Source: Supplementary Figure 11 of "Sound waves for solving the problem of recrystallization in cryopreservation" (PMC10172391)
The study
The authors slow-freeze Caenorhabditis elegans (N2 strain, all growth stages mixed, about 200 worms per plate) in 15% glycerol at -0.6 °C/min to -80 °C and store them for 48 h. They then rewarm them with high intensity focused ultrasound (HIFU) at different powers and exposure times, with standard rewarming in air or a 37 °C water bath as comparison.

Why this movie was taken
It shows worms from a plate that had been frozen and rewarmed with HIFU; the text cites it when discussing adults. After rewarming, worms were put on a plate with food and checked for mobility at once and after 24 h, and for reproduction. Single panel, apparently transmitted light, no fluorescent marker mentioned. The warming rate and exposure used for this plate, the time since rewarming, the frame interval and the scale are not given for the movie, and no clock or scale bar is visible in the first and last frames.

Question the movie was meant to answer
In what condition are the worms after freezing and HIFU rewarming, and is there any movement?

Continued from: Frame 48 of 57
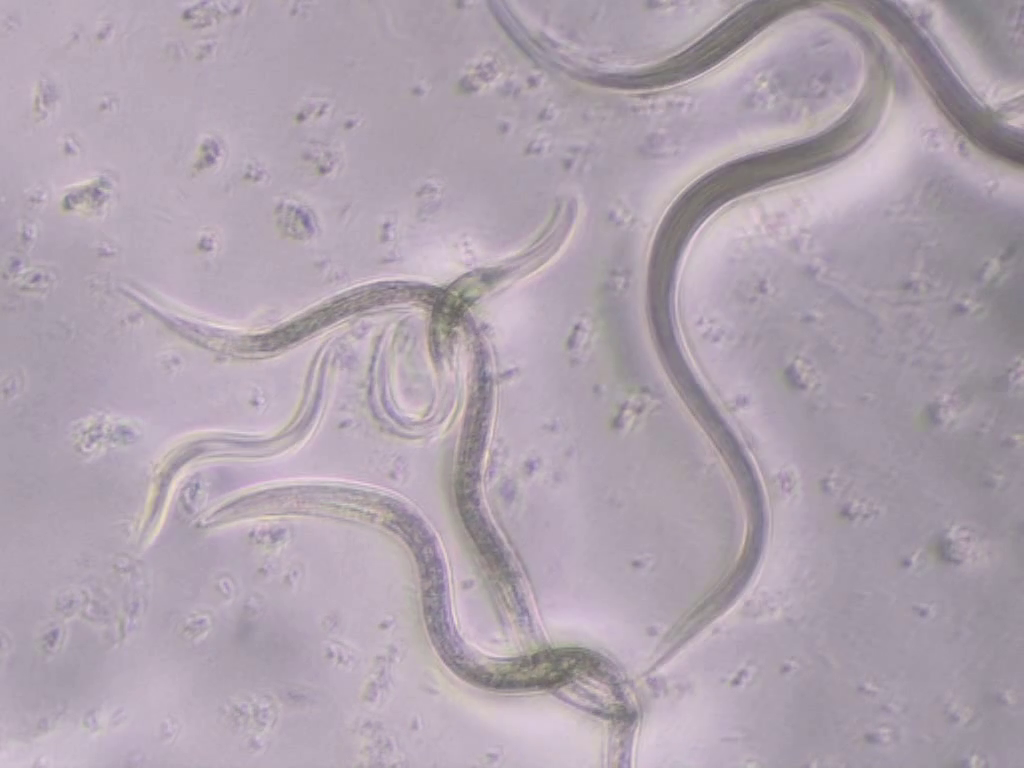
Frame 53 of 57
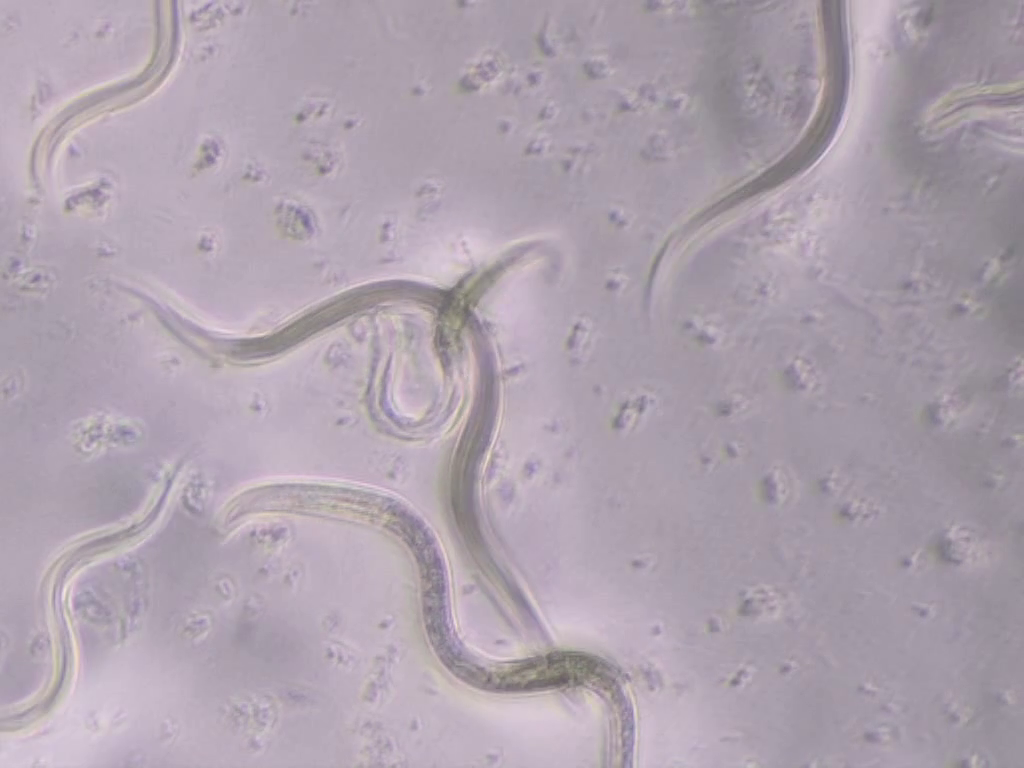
Forward crawling still carries most of the travel. The thick worm draws its tapering tail through the bends its body just made, so its muscles keep relaying the wave to the tail. The slim larva moves on past the granular worm's head in the same way, and another larva enters, hooking its tip beside debris.

The second thick worm leaves by the same rule: its front has gone ahead, and its tapered rear is drawn along the existing curve until the whole animal is out of view. The two thick worms overlap as they pass, and neither visibly backs away.

The mid-sized worm keeps its body in place while its clear head tip extends past the granular worm and shifts its aim. Its contents then smear lengthwise and the head draws back under the granular worm, probably renewed backing. The granular worm hooks its head only slightly as the larva clears it, and the looped larva sweeps its tip while its coil holds, so both still show local bending without travel.

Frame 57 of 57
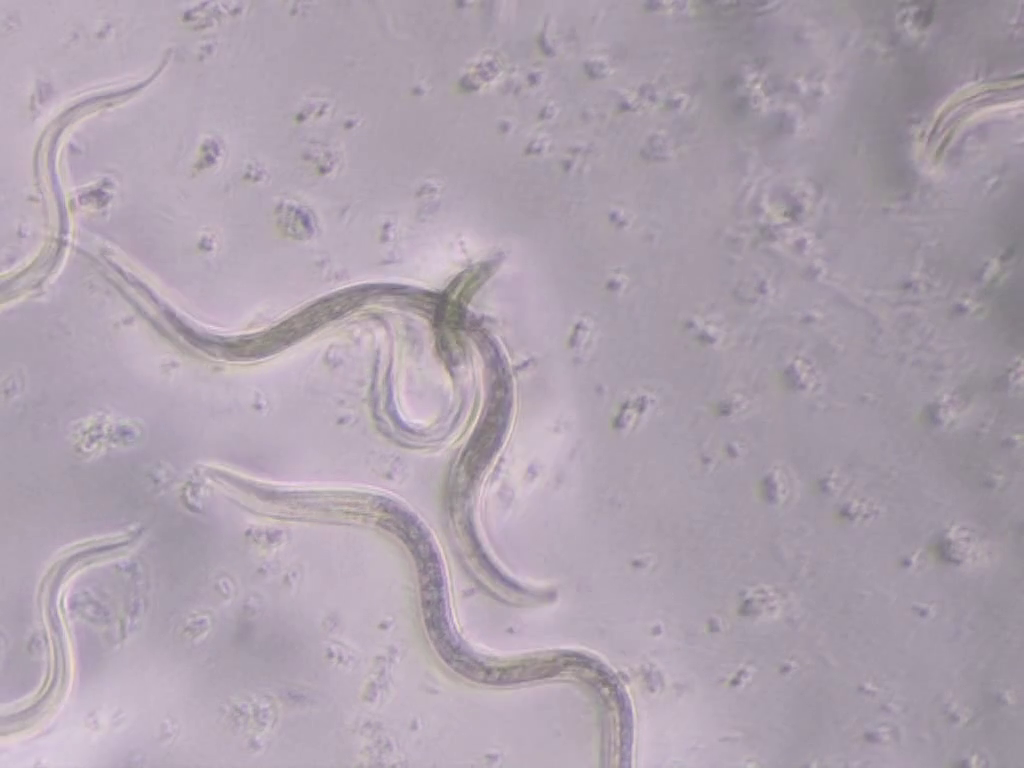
The mid-sized worm completes a second reversal, supporting the renewed backing suspected earlier. Its head pulls clear of the granular worm and hooks sideways on open ground, while its tail lengthens along its own curve until it meets a passing larva. Backward and forward motor states are thus both usable in the same animal. That shows working motor neurons and muscle; it suggests, without proving, intact command interneurons, because A-class motor neurons can drive backward movement without them (PMC5780044).

That larva draws nearly its whole body through one bend, and the thick worm's tail leaves view; both are forward crawling. The slim larva also slips along its track, then slows. The looped larva hooks its tip and retracts it, still with little travel. The granular worm unhooks its head and swings it the other way over a nearly stationary body, so after its early backing it now bends without travelling.

Overall, this field shows vigorous, coordinated movement after freezing and HIFU rewarming. It cannot give a survival rate, or show fertility or later health.

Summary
Each worm crawls when motor neurons drive dorsal and ventral body-wall muscle in alternation, bending a pressurised body within its elastic cuticle. The bends push against the surface with little slip. At frame 1 the worms looked intact, but posture alone could not prove life. By frame 8 several younger worms crawled past stationary debris, and by frames 12–15 the adult drew its length along its own track and away. Larvae steered and passed one another through frames 17–32. The granular worm backed up slowly in three bouts between frames 8 and 31, about two body widths in all, then mainly swung its head. One looped larva crawled forward, probably backed up around frames 18–28, coiled and turned out again by frame 38, later moving mainly its tip. The mid-sized worm, after creeping forward, backed up around frames 37–43, paused, then backed again by frames 53–57. Two thick late-stage worms crossed around frames 41–56. Motor circuits, muscle and energy supply therefore worked in all the worms followed closely. Only frame numbers are available, and every fifth frame is a repeat, so speeds, bursts and brief pauses cannot be read reliably.

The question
Yes, there is movement, and the movie shows it clearly: larvae (frames 4–57), an adult (frames 8–17) and thick late larvae or young adults (frames 41–56) crawl in coordinated waves, and several worms reverse. Bodies look continuous and turgid, without visible rupture. Even the least mobile animal followed, the granular worm, backs up slowly (frames 8–31) and bends its head (frames 20–57).

On condition the answer is partial. The movie cannot give a survival rate, fertility, later health or subtle injury. Without the exposure used, time since rewarming or an unfrozen or conventionally rewarmed control, it cannot credit HIFU with the recovery. Worms entering from elsewhere also prevent a fixed count.

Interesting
1. The granular worm backs up early, then sweeps its head over a nearly stationary body (frames 32–57). This could be normal dwelling or quiescence, or partial cold or heat injury to the forward circuit: worms without premotor interneurons also oscillate the head without propagating the bend (PMC5780044). The pattern is clear but its cause uncertain. A harsh touch, then calcium imaging of body-wall muscle and a 24 h recheck, could separate these.

2. At least two animals back up, the granular worm in bouts (frames 8–31) and the mid-sized worm twice (frames 37–57); the looped larva probably does so too before its coiled turn. Motor neurons for both directions probably survived; whether command interneurons did, and whether contact triggered the reversals, is a guess. Compare reversal rates and touch responses in frozen and unfrozen worms, and image AVA and AVB interneurons.

3. Worms repeatedly thread along one another's flanks, and one larva stays in the mid-sized worm's bend through frame 57, although it can crawl and turn there. Capillary water films, attraction or poor escape could explain this; my confidence is low, with few animals. Track clustering at different surface wetness and worm density, with unfrozen controls, and film isolated coiled larvae.

